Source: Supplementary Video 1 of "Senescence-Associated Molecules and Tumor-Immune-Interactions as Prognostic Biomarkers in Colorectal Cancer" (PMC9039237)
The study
The authors make cultured human colorectal cancer cells (Caco-2) senescent with low-dose etoposide (5 µM for 48 h, then 72 h recovery), add immune cell lines and study how the two populations interact; they also examine senescence markers in patient tumours.

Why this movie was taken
It is live imaging of a co-culture. TALL-104 cells, a human line with properties of cytotoxic T cells and NKT cells, were added to etoposide-treated adherent Caco-2 cells. Not every Caco-2 cell in such a culture is senescent; senescent cells in culture are typically flat and enlarged ("fried egg" shape). Greyscale transmitted light, single panel, no fluorescent marker or label. Magnification 100x, 32°C; the methods give one picture every 30 s during a 180 min incubation. No clock or scale bar is visible in the first and last frames, and the exact times of those frames are not stated.

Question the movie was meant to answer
How do the immune cells and the Caco-2 cells behave over time when together, and do senescent and non-senescent Caco-2 cells differ?

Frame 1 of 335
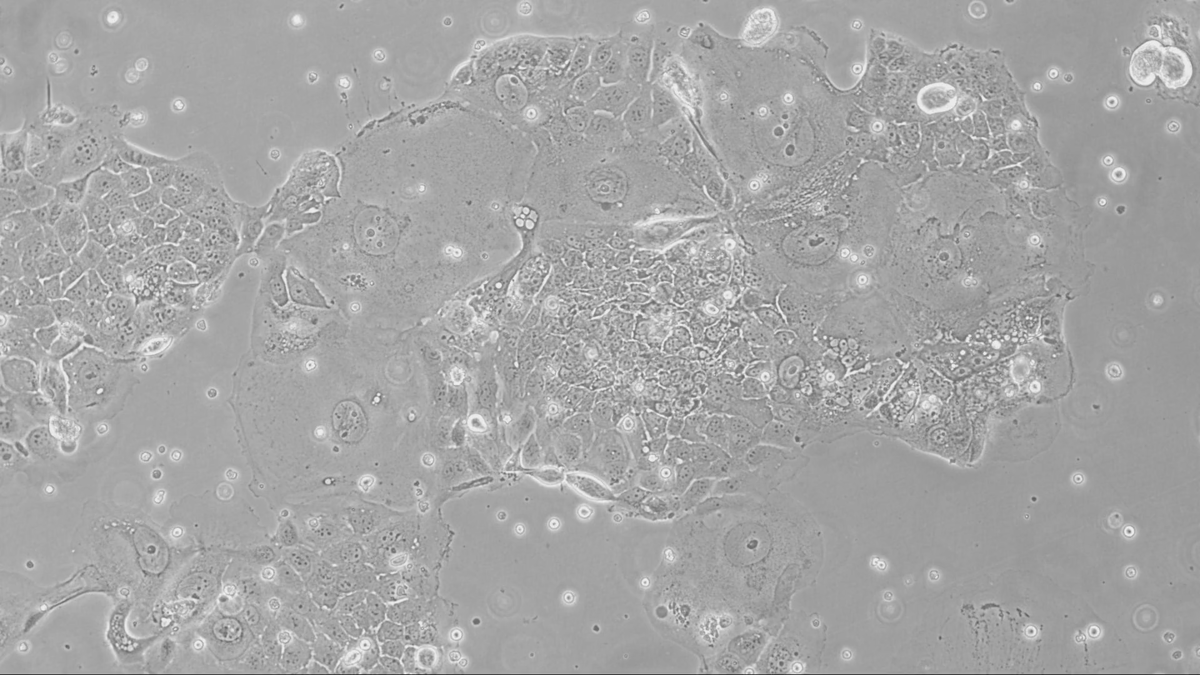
The culture pairs an epithelial tumour with killer lymphocytes. Caco-2 cells normally grow as cohesive islands, and here many remain small, polygonal and tightly packed with bright borders. Among them lie enormous, thin cells with large nuclei and prominent nucleoli, each covering the area of many compact neighbours. This fits the "fried egg" form of senescence: etoposide traps topoisomerase II on broken DNA, and damaged cells can stop dividing yet keep growing, perhaps with extra genome copies. Without a marker, shape only suggests which cells are senescent.

The small, round, refractile bodies are probably mostly TALL-104 cells, with some debris possible. They are scattered over compact cells, giant cells and bare substrate alike, some out of focus and so probably still above the layer, with no obvious preference yet. In other work, TALL-104 cells kill tumour targets without MHC restriction, by attaching and releasing perforin and granzymes. The experiment asks whether they crawl, dwell and kill differently on the two Caco-2 types.

At this point the giant cells are spread and attached, with intact-looking nuclei. A few larger rounded cells and a stalked cell with swollen vacuoles suggest stress, death or, for the rounded ones, mitosis; one frame cannot attribute these to lymphocytes.

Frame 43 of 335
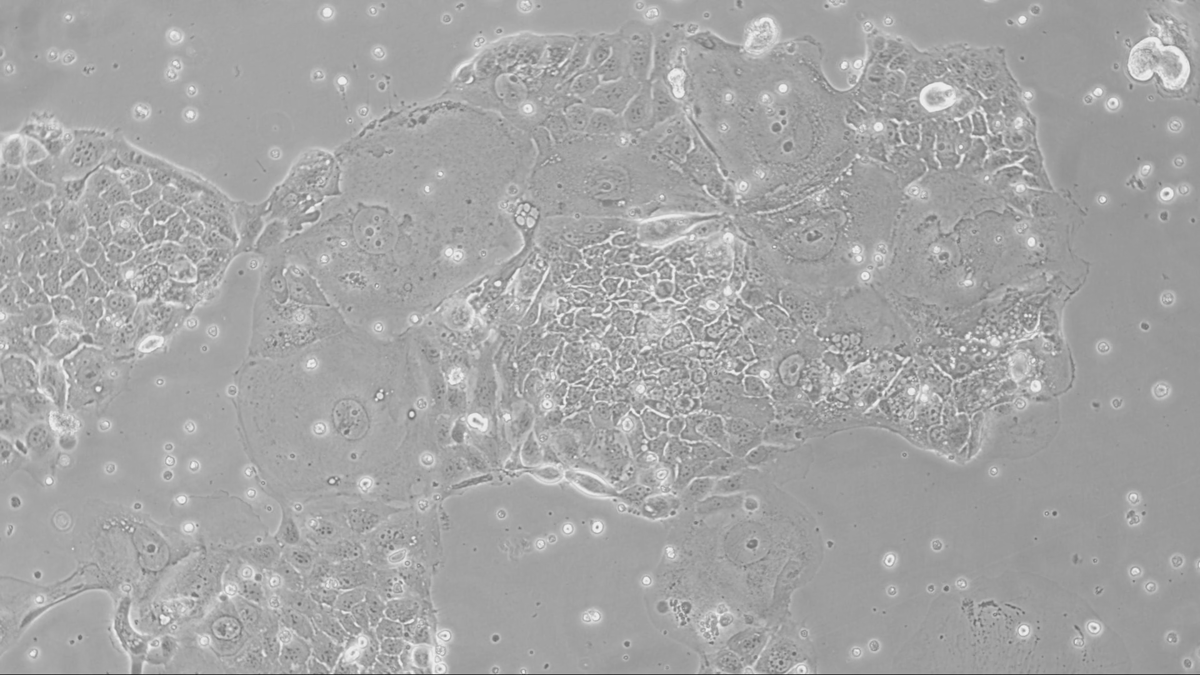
The tumour layer appears to be holding the lymphocytes, the first step any contact-dependent killer needs. Many small round cells on Caco-2 cells, including a pair and a small cluster on giant cells, stay almost in place for roughly 20 minutes (if frames are 30 s apart), whereas many beyond the layer shift or disappear. That difference suggests adhesion, perhaps through integrins binding ICAM-1, while the loose cells are probably carried by fluid or crawling weakly at 32°C. Retention occurs on compact and giant cells alike, so no preference for senescent cells shows yet.

The compact islands seem to be tightening: their cell borders become thicker and brighter, and the edge of the lower-left island draws back. Actomyosin contraction or slight shrinkage could do this, although focus varies. One elongated cell wedged beside a giant cell pulls in to a small rounded body, probably detaching or dying, without clear lymphocyte involvement. The giant cells remain spread with intact nuclei, so binding has not yet meant visible killing.

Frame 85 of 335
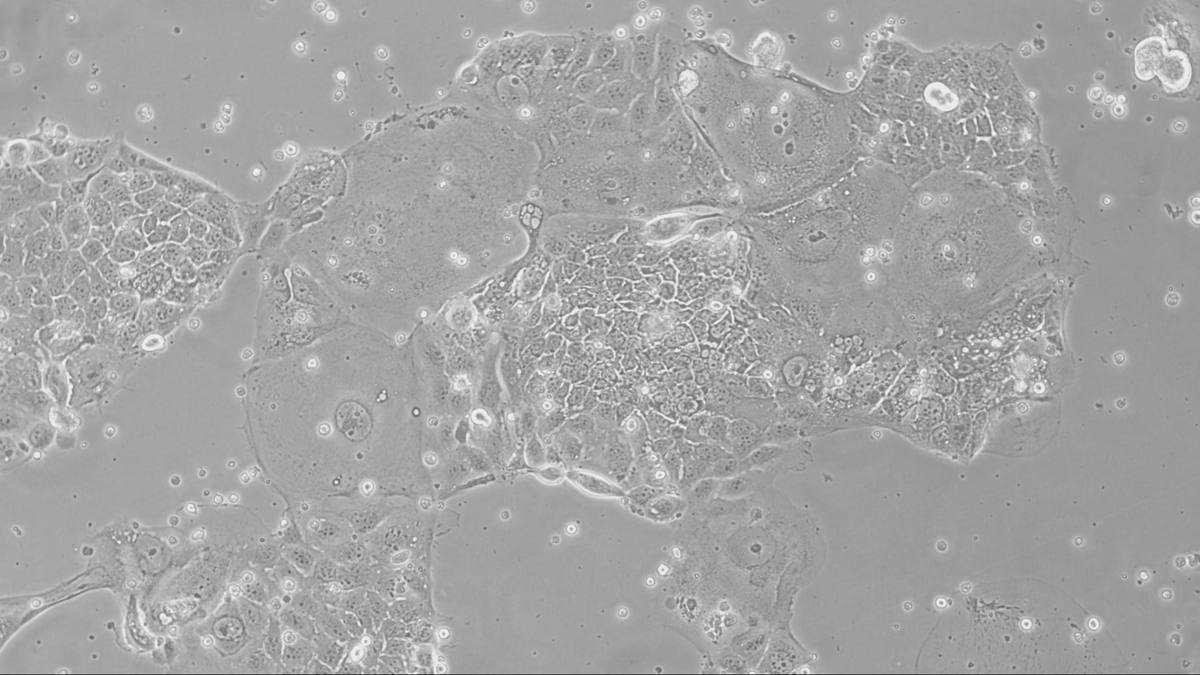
The giant cells are remodelling their surfaces, and the first of them now retracts a free margin. On the giant cell near the right-hand free edge, a jagged front crossing the cytoplasm moves away from the nucleus and fades within about 10 minutes (if frames are 30 s apart), and a similar line over the large left-hand cell also disappears. These were probably actin-driven dorsal ruffles, or the edges of overlapping lamellae sliding over one another. Meanwhile the giant cell at the upper free edge of the main island pulls its thin, scalloped margin back into one continuous, thickened, concave rim, the shape expected when actomyosin pulls between two lateral anchors. The nuclei stay intact, so these cells look alive and mechanically active.

The lymphocyte trio on one giant cell holds its position, while a nearby pair separates slightly without leaving. However, several small round cells on bare substrate also stay nearly still, and a few gather into a small cluster there. That weakens my earlier inference: remaining in place need not mean tumour-specific adhesion. The loose ones that do move nearly all travel the same way, which suggests fluid drift rather than crawling toward targets. Contact here still shows neither target preference nor killing.

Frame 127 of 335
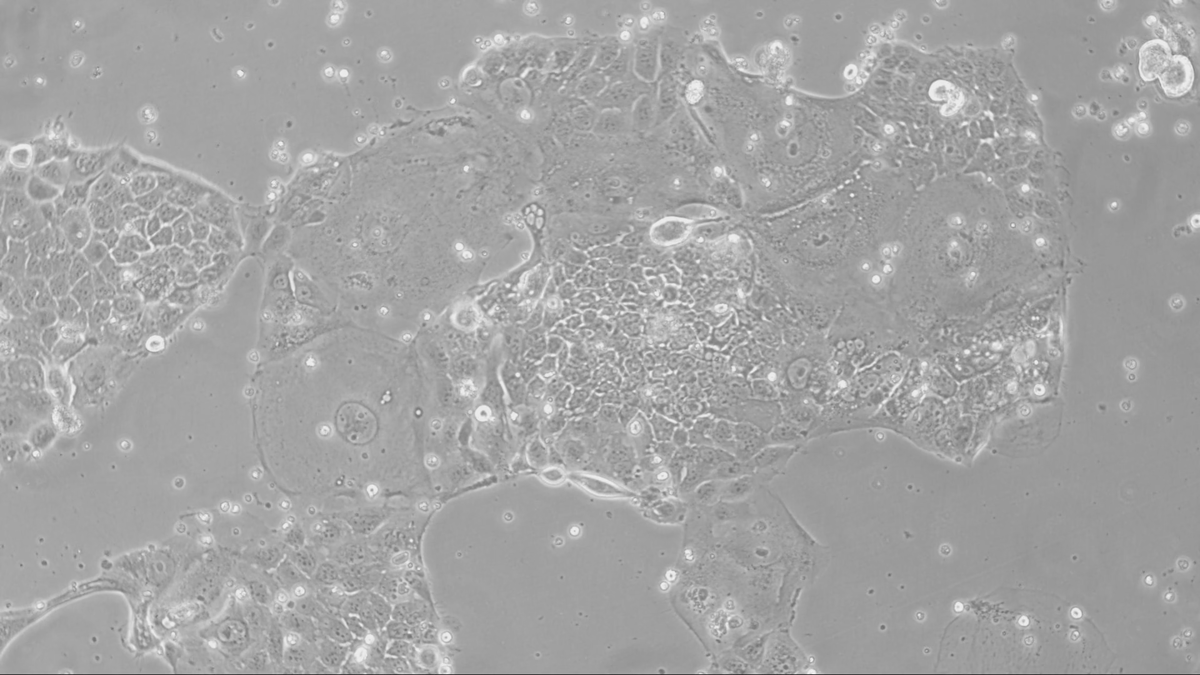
Several giant Caco-2 cells now pull their thin skirts inward, so net loss of spread area is no longer confined to the upper margin. The giant cell hanging below the main island changes shape most: its broad, faint lamella becomes a sharper, partly concave edge ending in a point. Such arcs usually mean contractile actomyosin is pulling between remaining focal adhesions. The isolated giant cell at lower right also draws in, the upper giant cell's concave rim recedes steadily, and the neighbouring compact island's free edge becomes taut. Because both cell types contract, this may be general stress, 32°C or changing medium as easily as lymphocyte attack.

The spindle cell above the central compact island rounds into a refractile oval, and a rounded cell at upper right becomes lobed, suggesting blebbing. Neither shows a clear lymphocyte trigger. Lymphocytes on the right-hand giant cell rearrange locally without leaving, while its nucleus remains intact; others cluster on bare substrate. I still see no demonstrable killing or preference.

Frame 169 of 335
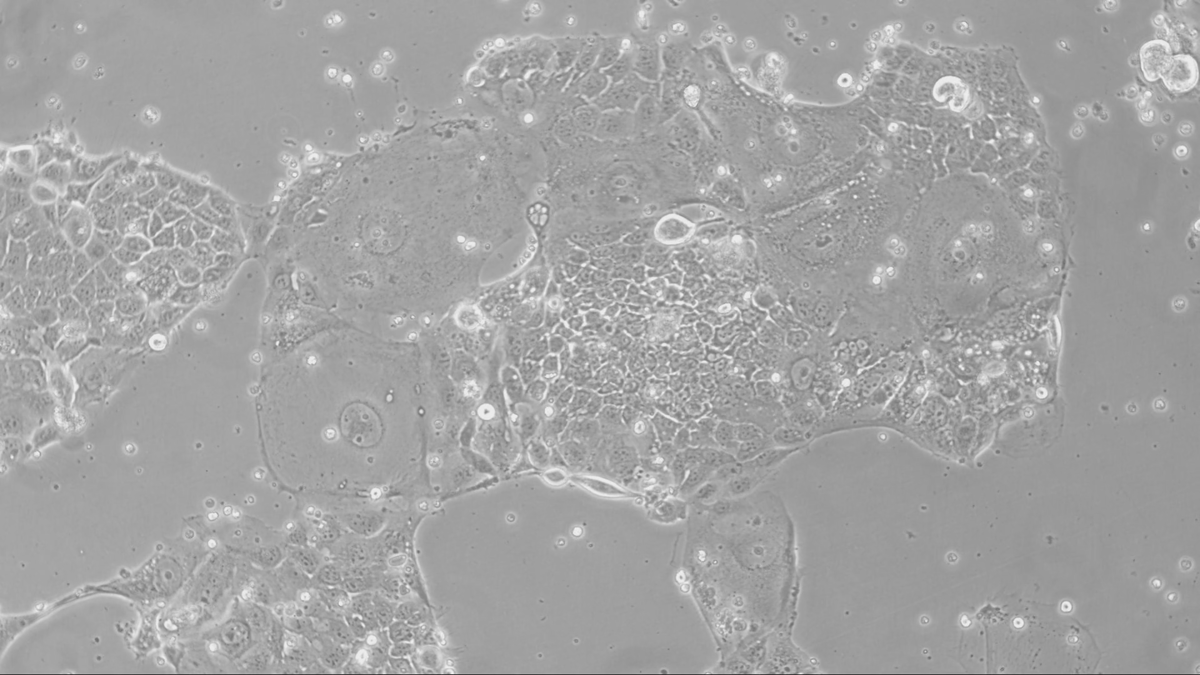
The giant Caco-2 cells are losing attachments to the substrate and now also to the compact cells. The pointed corner of the giant cell hanging below the main island holds for most of the interval, then withdraws within a few minutes (if frames are 30 s apart), leaving a nearly straight, thickened edge. A long hold followed by quick recoil suggests an adhesion giving way under actomyosin tension. Beside the stalked, vacuolated cell, the upper left-hand giant cell draws off the central island, and a smooth lens-shaped opening becomes distinct. Several small round cells line its inner rim, having shifted together along the stalk side, so an exposed edge collects them. The upper giant cell's concave rim also keeps receding slowly. None of these cells rounds up and the nuclei stay visible, so this is retraction rather than evident death.

The refractile oval cell above the central compact island becomes rounder, while the lobed cell keeps its shape; rounding alone cannot separate detachment, death or mitosis.

On the right-hand giant cell, the small lymphocyte group stays together with only local shuffling, and its host remains spread. Prolonged contact without collapse means no effective killing is visible here yet, although sublethal injury could go unseen without a death marker.

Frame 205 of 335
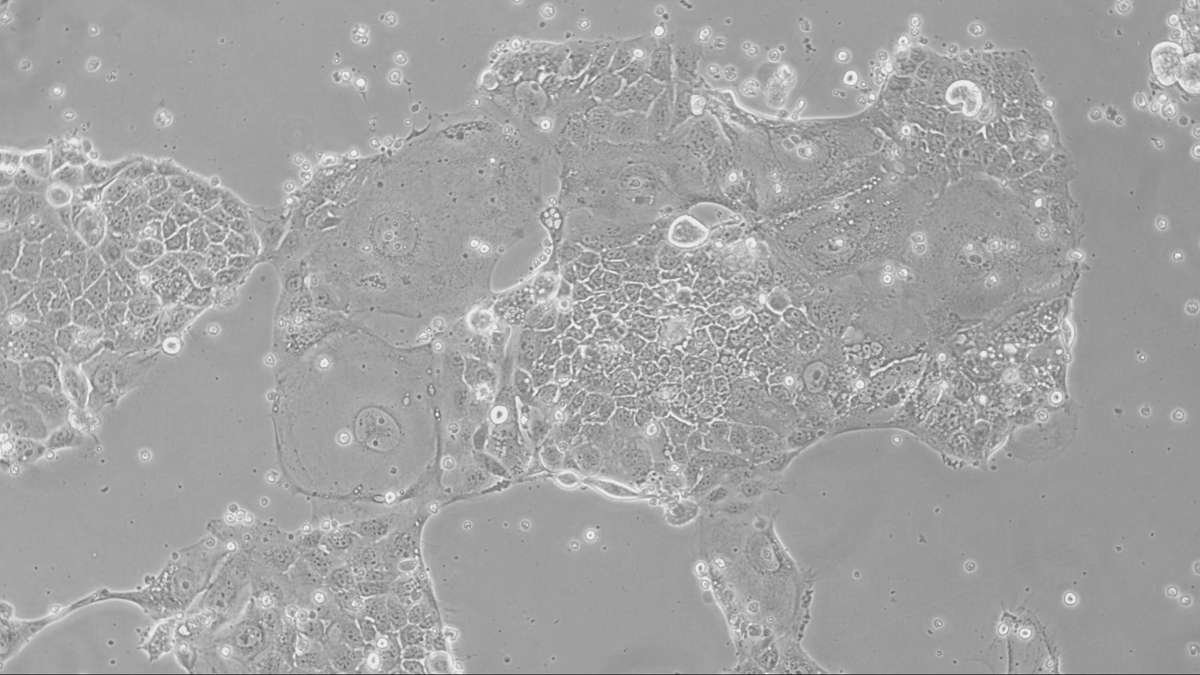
The giant Caco-2 cells keep losing spread area, most strongly in the isolated one at lower right. Over about 18 minutes (if frames are 30 s apart), the visible part of its broad, faint skirt narrows to less than half its width, probably as contraction outlasts the remaining adhesions. Much of this cell lies outside the view, so I cannot tell retraction from early death. One small round cell at its edge becomes irregular and elongated for several minutes, then rounds again. That could be an active contact, but the skirt was already drawing in beforehand, so it cannot have started the retraction.

The giant cell hanging below the main island also narrows, and its free side becomes concave and ragged, perhaps with retraction fibres or small blebs. Its nucleus still looks intact. The two large left-hand giant cells begin to part at their shared border, where a narrow opening appears. Near the end of the interval the whole field is displaced and several margins start to move faster, so a disturbance of the dish or a change in frame spacing must be considered.

The right-hand giant cell is a useful contrast: its lymphocyte groups persist with little rearrangement, yet it stays spread. Lymphocyte contact therefore does not predict retraction here, and free margins or fewer neighbours may matter more.

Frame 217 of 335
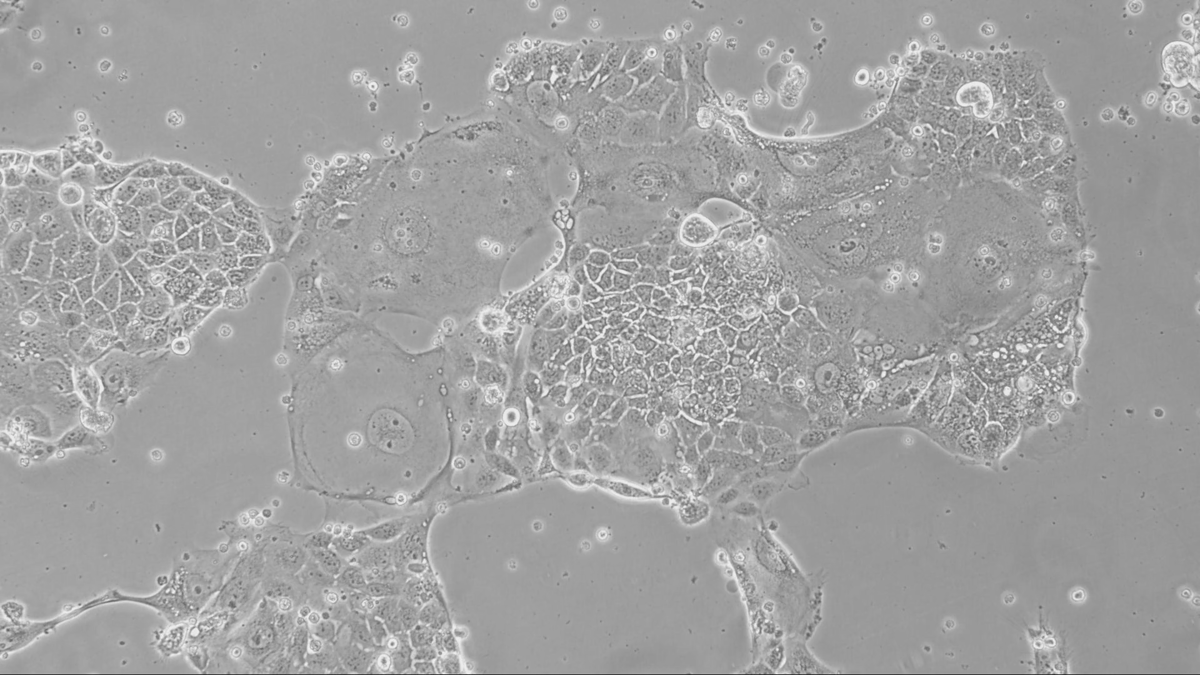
Retraction accelerates in several giant Caco-2 cells at once, and they now separate from each other as well as from the substrate. The upper giant cell's concave rim recedes about four to five times faster per frame than in the first part of the movie. The gap between the two large left-hand cells widens into a clear, concave opening; tension on cadherin junctions, or overlapping lamellae sliding apart, could produce this. The acceleration starts as the whole field shifts, and suspended particles also drift nearly twice as far per frame. A disturbed dish or longer frame intervals could therefore explain part of it, though a twofold longer interval would not account for the rim's speed.

The cell hanging below the main island narrows again and its free edge grows more ragged. Its nucleus looks compressed and is harder to outline, so I can no longer call it clearly intact. The isolated cell at lower right has shrunk to a small, granular, spiky body carrying two small round cells that its retraction brought together. Advanced detachment or early death is likely, though the view cuts it off.

On the right-hand giant cell, one lymphocyte cluster stays and gains a newcomer, while two cells near the nucleus glide toward the host's lower margin. They travel roughly with the suspended particles, so passive drift over the surface is as likely as crawling. Their host remains spread, again without visible killing.

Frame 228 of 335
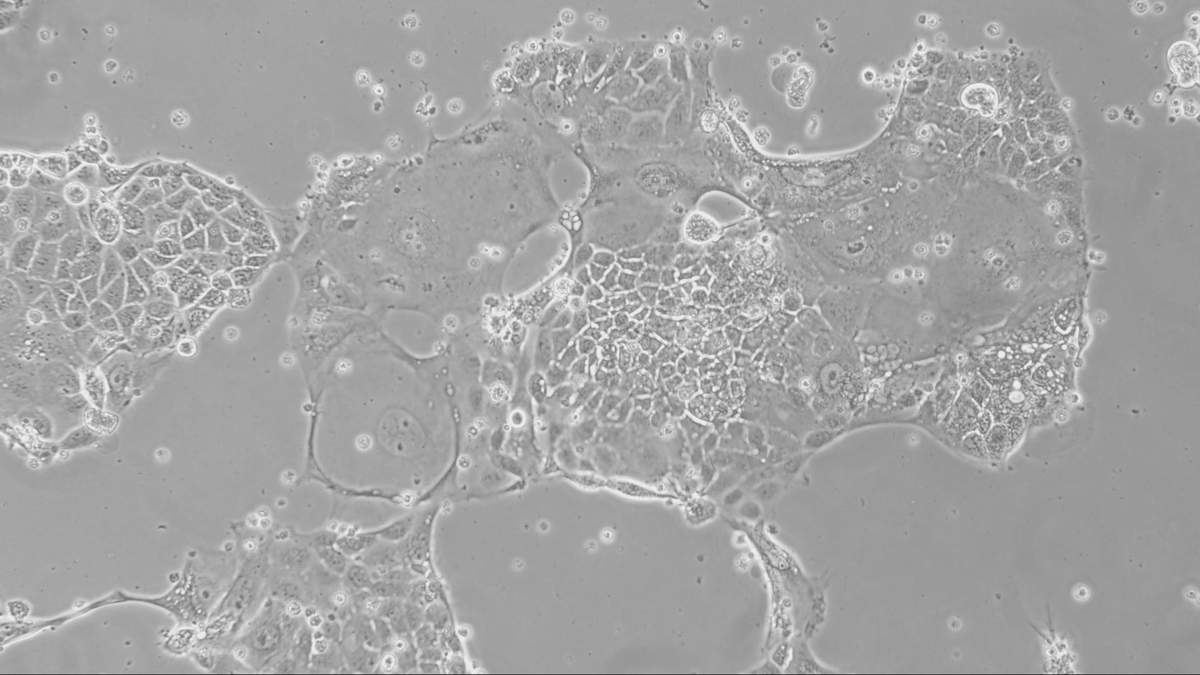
Contraction is now pulling the left-hand giant Caco-2 cells apart on several sides at once. Over about 5 minutes (if frames are 30 s apart), the gap between them widens, openings along the upper cell's border with the central island enlarge, and the lower cell's outer margin bows inward between corners that still hold. The gradual pace suggests sustained actomyosin tension and successive failure of junctions and focal adhesions. The lower cell still has an intact-looking nucleus, so this remains retraction rather than evident death. The upper giant cell's concave rim keeps receding quickly, flattening its nucleus beneath it.

The giant cell hanging below the main island loses about half its remaining width, chiefly from its left side. The isolated cell at lower right is compact with long, thin spikes, probably retraction fibres marking its former footprint; it could be dying.

On the right-hand giant cell, the lymphocyte that had just joined the cluster passes round it and moves on across the host, while the original three stay. Another travels over from the neighbouring cell and stops beside the pair. Some contacts are therefore brief encounters by passing cells and others are stable, and both the movement and the stops could be passive. The host remains spread. This still does not link lymphocyte contact to retraction.

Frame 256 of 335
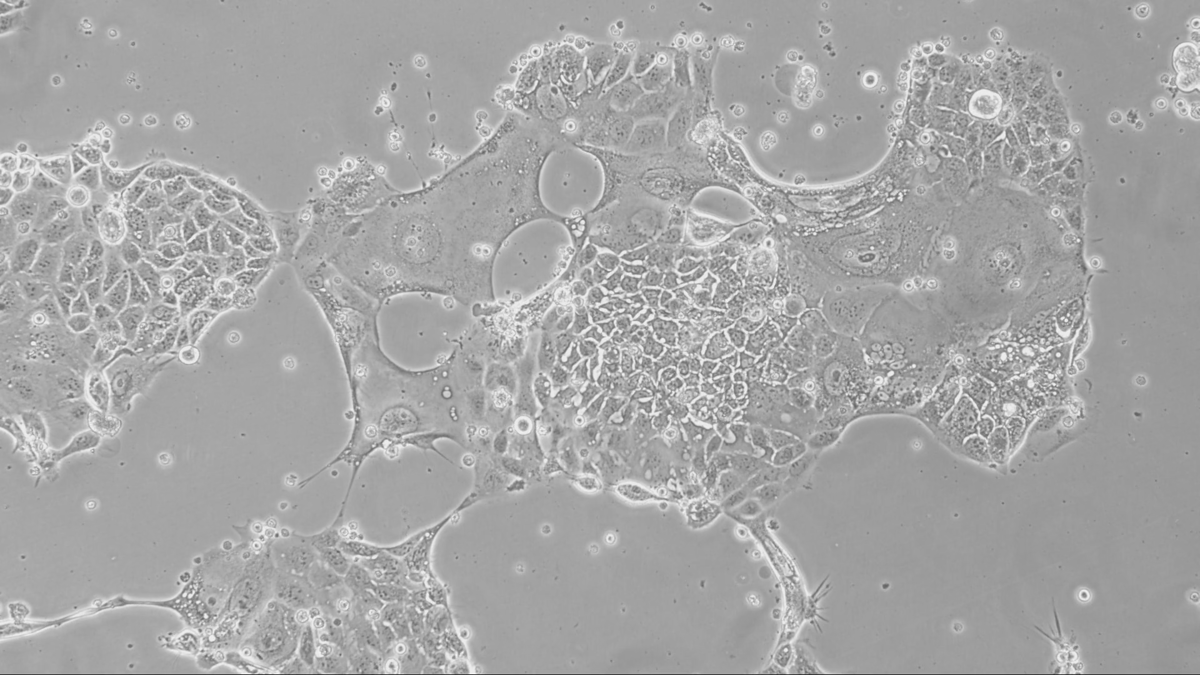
The lower left-hand giant Caco-2 cell loses its hold on the island below it. Its outer side bows in gradually, then one lower attachment lets go abruptly and the margin recoils within about 2 minutes (if frames are 30 s apart), leaving thin strands that still reach toward the old attachments. Slow loading followed by sudden release again fits failing adhesions under actomyosin tension. Its nucleus becomes a flatter oval but remains visible, so this is collapse of the spread form, not proven death. The openings around its upper neighbour widen and round up, as expected when tension pulls evenly on their rims. The cell hanging below the main island is now a narrow strip with spiky, probable retraction fibres.

The upper giant cell's rim recedes further and then slows, and the cell is now a stretched, granular arc slung between the islands on either side, its nucleus flattened along the arc.

The refractile rounded cell above the central compact island becomes a wedge with straight sides beside a widening opening. It may be re-spreading or simply pulled out by its neighbours; the second would say nothing about whether it is alive.

On the right-hand giant cell, the lymphocyte trio and pair persist while the host stays spread with clear nuclei, partly thanks to sharper focus. Contact still does not predict retraction.

